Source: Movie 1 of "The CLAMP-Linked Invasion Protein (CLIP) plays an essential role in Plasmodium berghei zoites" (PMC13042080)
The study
The authors use a rapamycin-inducible Cre (DiCre) system in the rodent malaria parasite Plasmodium berghei to delete the gene for CLIP, a protein linked to the microneme protein CLAMP, and test what CLIP does in blood stages and in sporozoites, the stage transmitted by mosquitoes.

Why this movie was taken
It is the untreated control for a motility assay. The parasites are clipcKO sporozoites (floxed, HA-tagged clip gene) not exposed to rapamycin, dissected from mosquito salivary glands. They carry a constitutive GFP cassette (green). They were kept on ice, put in medium with 10% serum, spun gently onto a chamber slide and warmed to 37°C; filming began after 3 min. Single panel, spinning disk microscope, 40x objective. Each frame is a maximum projection of 9 planes 1.5 µm apart. One frame per second for 3 min (181 frames), played at 7 frames per second. No clock or scale bar is visible in the frames supplied.

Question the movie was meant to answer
How do individual untreated sporozoites behave over 3 min after activation; do they move, and if so, in what way and what proportion?

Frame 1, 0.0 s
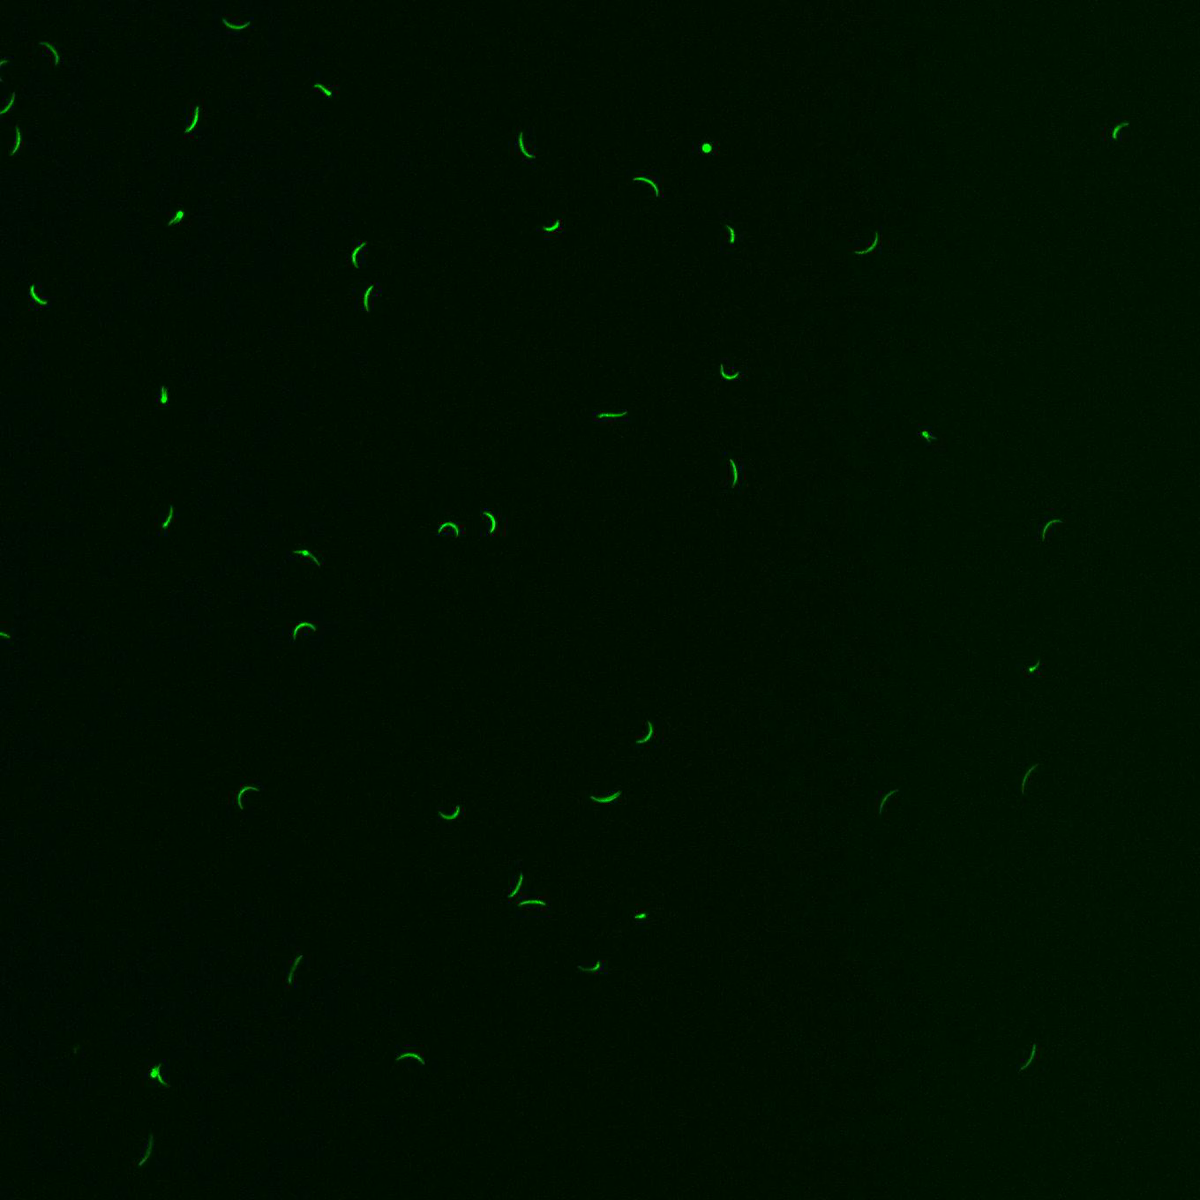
These are salivary gland sporozoites, the stage a mosquito injects into skin, where they must glide to reach a blood vessel. Each is a single curved, polarized cell held in shape by subpellicular microtubules beneath an inner membrane complex. From other work, warmth and serum albumin trigger micronemes at the apical end to release adhesins such as TRAP. Myosin A, anchored in the inner membrane complex, drives actin and its linked adhesins rearward, so the cell slides forward; on flat surfaces its curvature turns that path into circles. CLIP is linked to the microneme protein CLAMP, so its loss could affect secretion, adhesion or traction. Without rapamycin the floxed gene should be intact, making this the baseline.

About 45 GFP-filled sporozoites are scattered over the surface, mostly as separate crescents, so each can be followed with little interference from neighbours. Many lie lengthwise and are probably settled on their sides, the posture needed for circling. Several are short with one bright end, probably tilted or standing on one pole and foreshortened by the projection. One is a compact round body, perhaps an upright or a rounded-up, damaged parasite. They have had at least 3 min to activate, but one frame cannot show which are gliding, waving while attached, or still.

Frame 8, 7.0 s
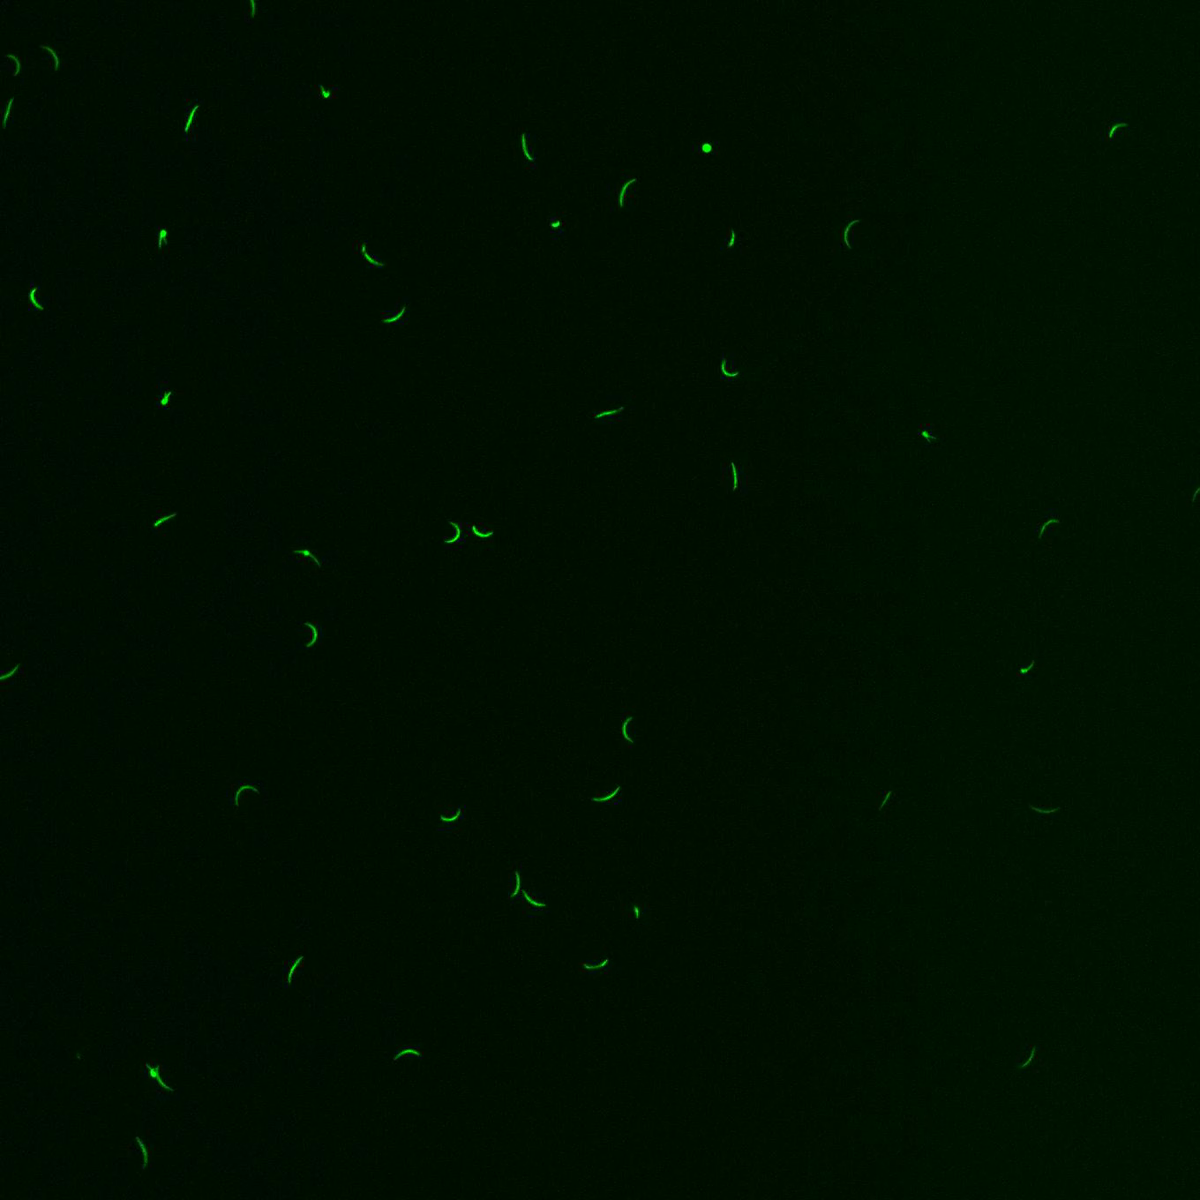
Productive gliding is under way in this untreated population: at least eleven sporozoites, about a quarter, advance along curved paths within 7 s. The three tightest circlers, an adjacent pair and a neighbour, each cover about two thirds to three quarters of a lap. All the clear circlers turn counterclockwise, the main direction on flat supports in other work (PMC12884444), where it is attributed to the sporozoite's built-in polarity and chirality. Their crescents follow their own curvature with little sideways drift, so the actin-myosin motor is probably pulling on adhesions that form at the front and release at the rear.

Traction is not continuous in every cell. One sporozoite stays nearly in place for about 4 s, then kinks and moves on, as if a persistent adhesion had let go. Others swing or tilt with little net travel, probably held at one site, and several crescents barely move. The round body stays unchanged, which favours an inactive or damaged parasite without proving it. Seven seconds is too short to classify the slow cells as non-motile.

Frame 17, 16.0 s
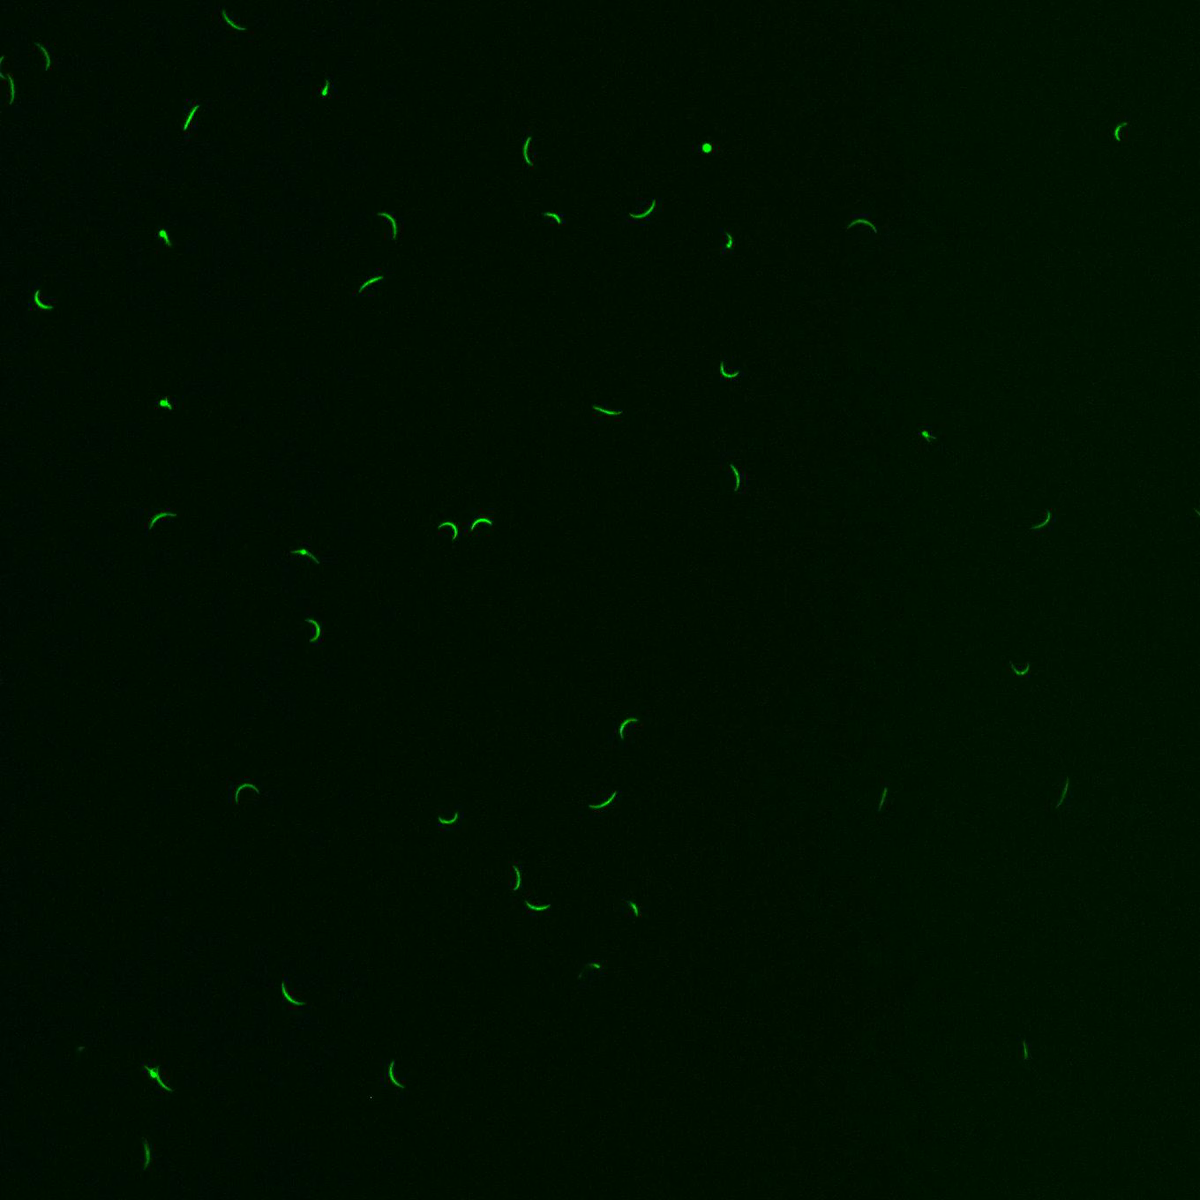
Gliding is sustained in this untreated population, and the motor can run a full circuit: one of the adjacent pair and the nearby circler each complete about a lap, counterclockwise, in 9 s. Its partner covers only about half a lap and slows after 12 s, so neighbours on the same surface differ, which points to control of speed within each cell, probably by local adhesion turnover. At least a dozen sporozoites, about a quarter, now advance along curves, mostly counterclockwise where the sense is clear. Some cross the field's edge, so counts must allow for arrivals and losses.

Two cells near the bottom barely progress at first, then shift along their curves after about 12 and 14 s. This suggests stick-slip, with traction building against adhesions that release late. Two stubby cells lengthen into crescents, probably laying the body down on the surface, a step toward gliding. Others pivot or roll without travelling, so they are active but probably tethered. The round body and several crescents stay put.

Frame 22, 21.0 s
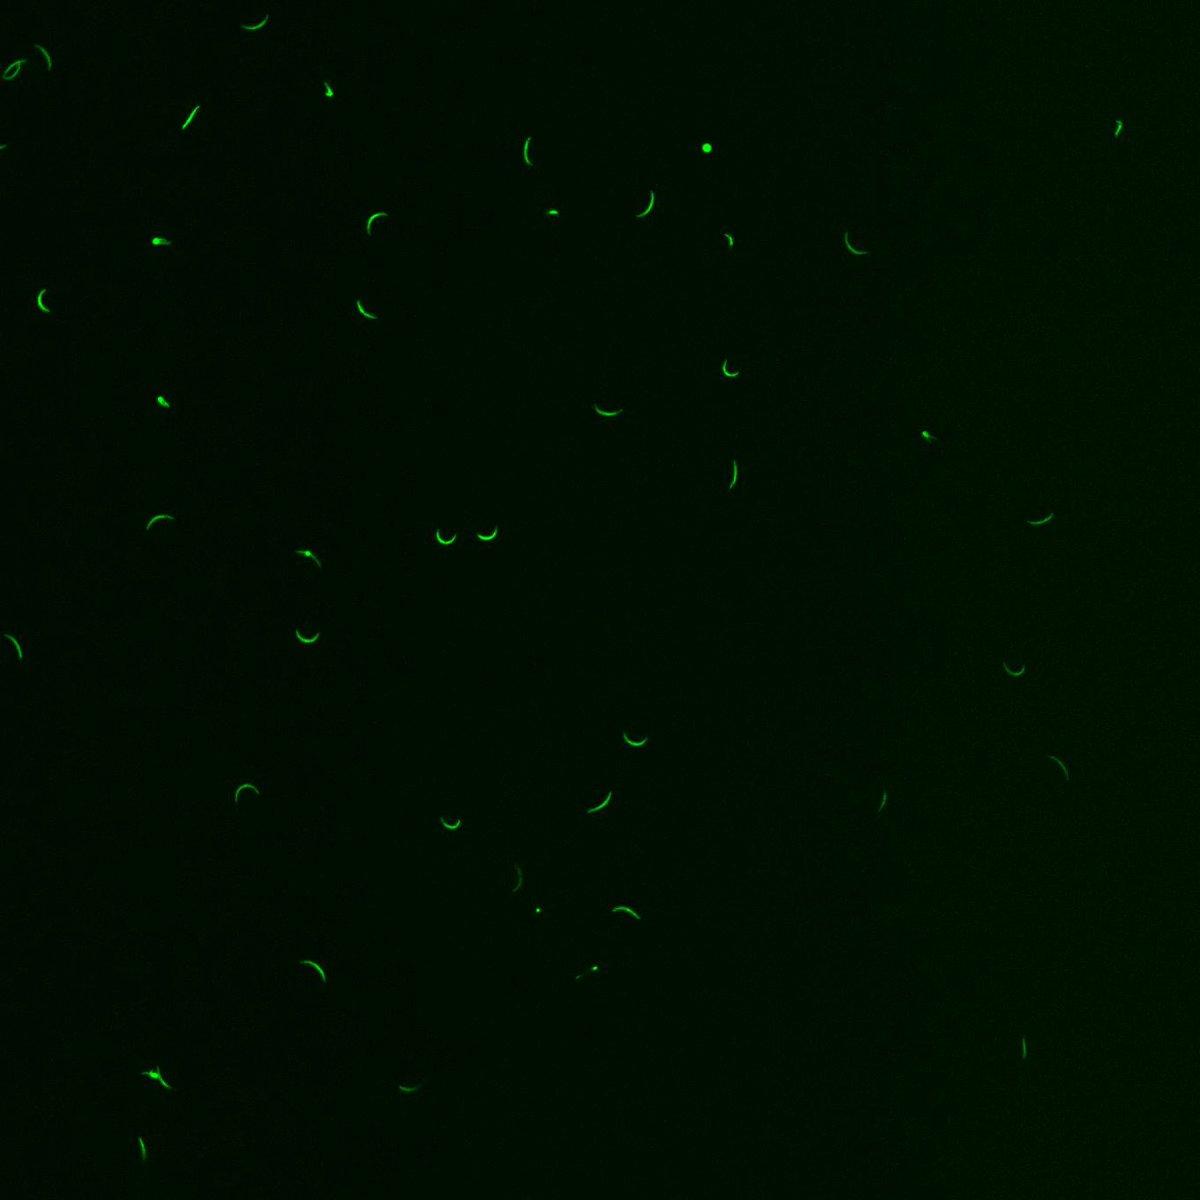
Motor output differs sharply between sporozoites and even within one cell. The fast solitary circler completes about three quarters of a counterclockwise lap in 5 s. The adjacent pair make just over half and about half a lap. The right-hand cell swings through much of that by 18 s, then slows, consistent with an adhesion that lingers before letting go.

About a dozen cells, still roughly a quarter, are gliding, including one that arrives over the left edge, so this steady share is not simply one fixed set of cells. Of two gliders near the bottom, one sweeps about half a lap, while the other slows by 18 s, then shortens and dims, perhaps tilting off the surface.

Adhesion is reversible. A crescent shrinks to a point by 20 s, probably rearing up on one pole, and its neighbour fades, perhaps lifting away. Close by, a stubby cell lengthens into a crescent, probably lying down. Other stubby cells only swing, probably held by one end, and the round body remains inert.

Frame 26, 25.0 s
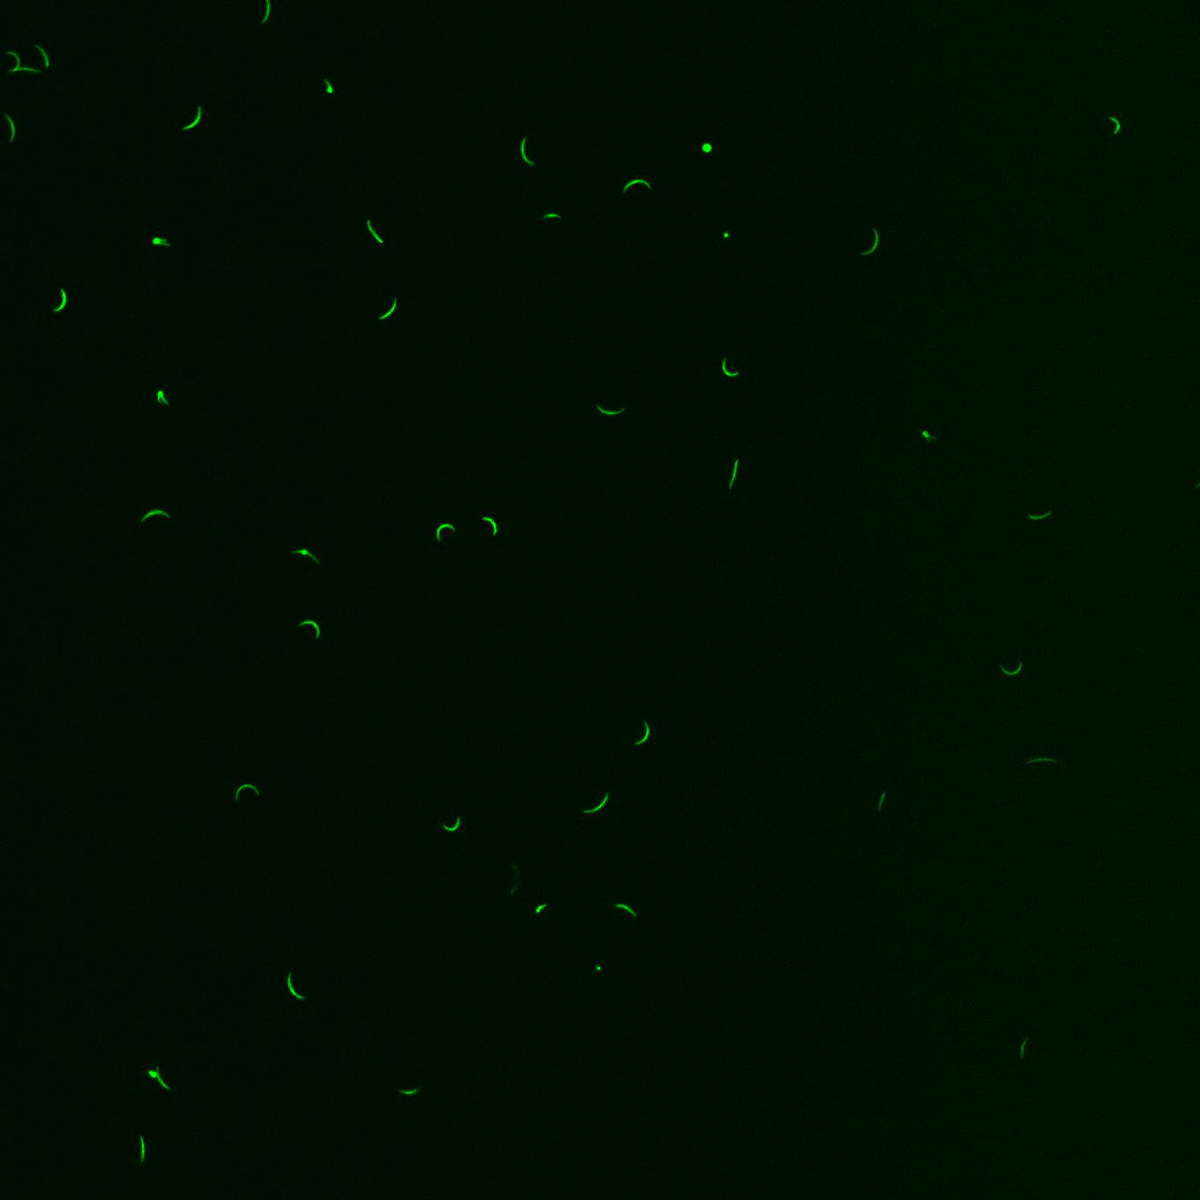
Gliding remains the steady output, with about 13 sporozoites, now nearer a third of those in view, advancing counterclockwise, but the pool is changing. A crescent near the left edge, still since filming began, starts at about 21 s and turns some two fifths of a lap by 25 s, so its motor had probably been held back or not yet engaged. One cell crosses in over the left edge and another leaves there. The left cell of the adjacent pair makes just over half a lap in 4 s, its partner about a third. The solitary circler drops from about three quarters of a lap in 5 s to less than half in 4 s, so speed also drifts within a cell that never stops.

One glider shows how traction can fail. It advances along its arc until 22 s, then kinks, straightens and stalls through 25 s. Probably an adhesion holds one part while the motor pulls elsewhere, though a roll onto its edge would also hide the curvature.

Attachment keeps changing in other cells. Two shrink to points, probably rearing up on one pole, while the parasite that earlier became a point starts to lengthen again by 25 s, so that posture is reversible. Its faded neighbour has nearly vanished, consistent with lift-off.

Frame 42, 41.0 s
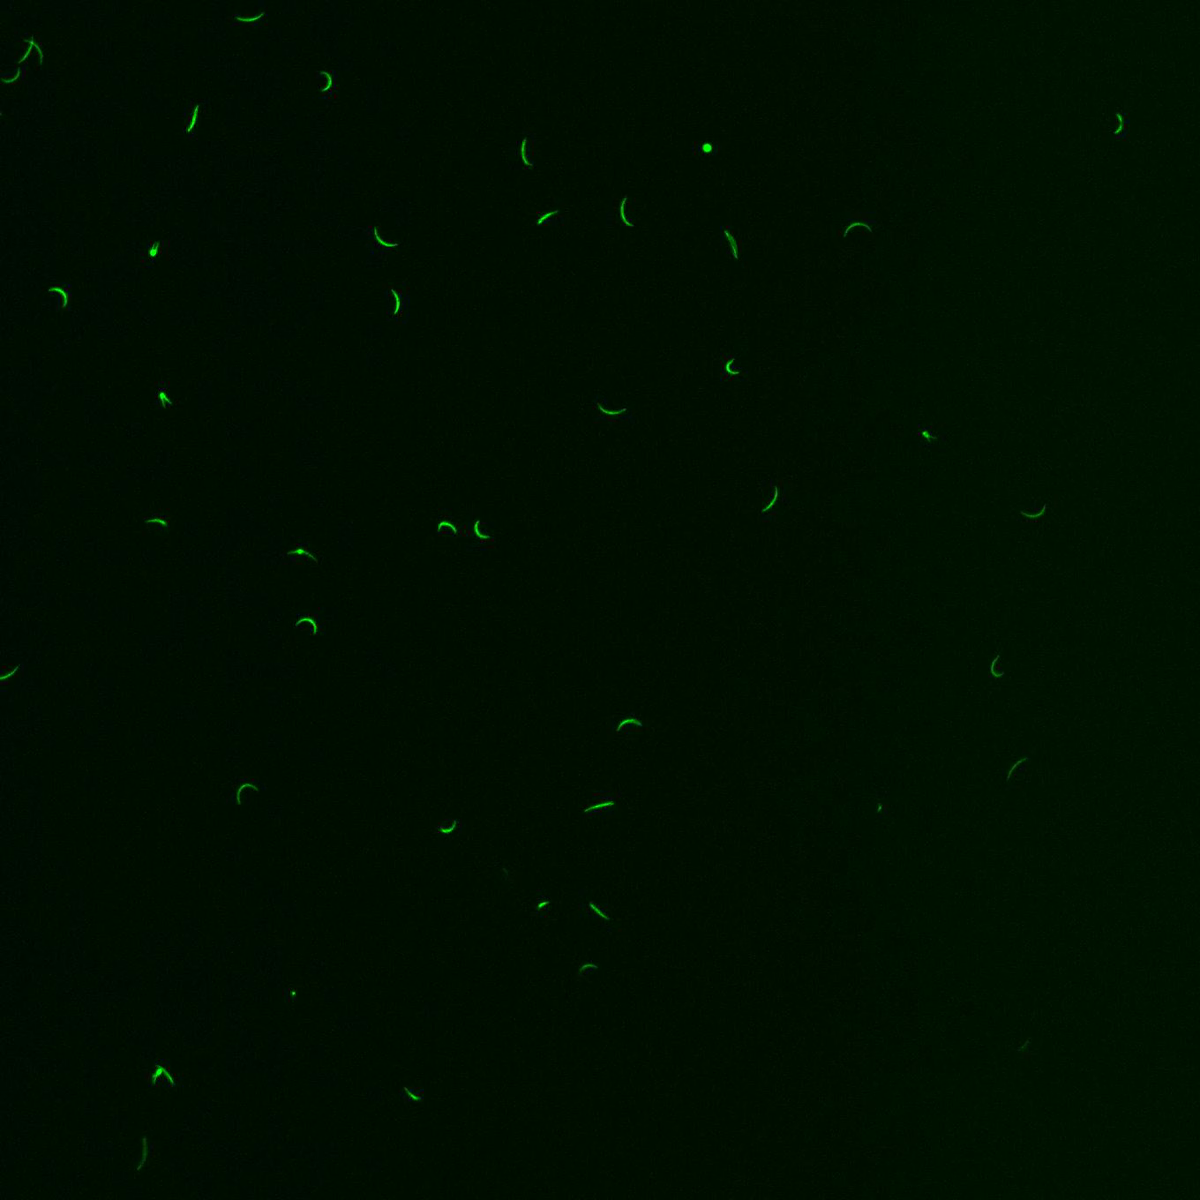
Gliding stays persistent in about a third of the visible sporozoites, but this longer window shows that even strong gliders can stop. The solitary circler makes about two counterclockwise laps in 16 s. The left cell of the adjacent pair covers most of a lap by about 33 s, then nearly halts, while its partner completes a lap in about 11 s and continues. Its body remains in place, so probably adhesions are failing to release or traction is lost, though motor output could also fall.

Recruits balance such losses. The left-edge crescent that had just started makes more than two laps, and a straightened parasite regains its bend by 28 s, then sweeps a wide counterclockwise arc. The glider that kinked earlier also regains its curve by 28 s, holds almost still for about 10 s, then advances by 41 s. Its stall was therefore reversible, consistent with stick-slip.

Attachment is equally changeable. One point-like cell lengthens by 33 s, shortens to a point at 36 s and extends again by 38 s, probably swinging about one attached pole. Another crescent shortens to a point by 28 s and stays that way, so it probably has not re-engaged along its length. The round body remains inert.

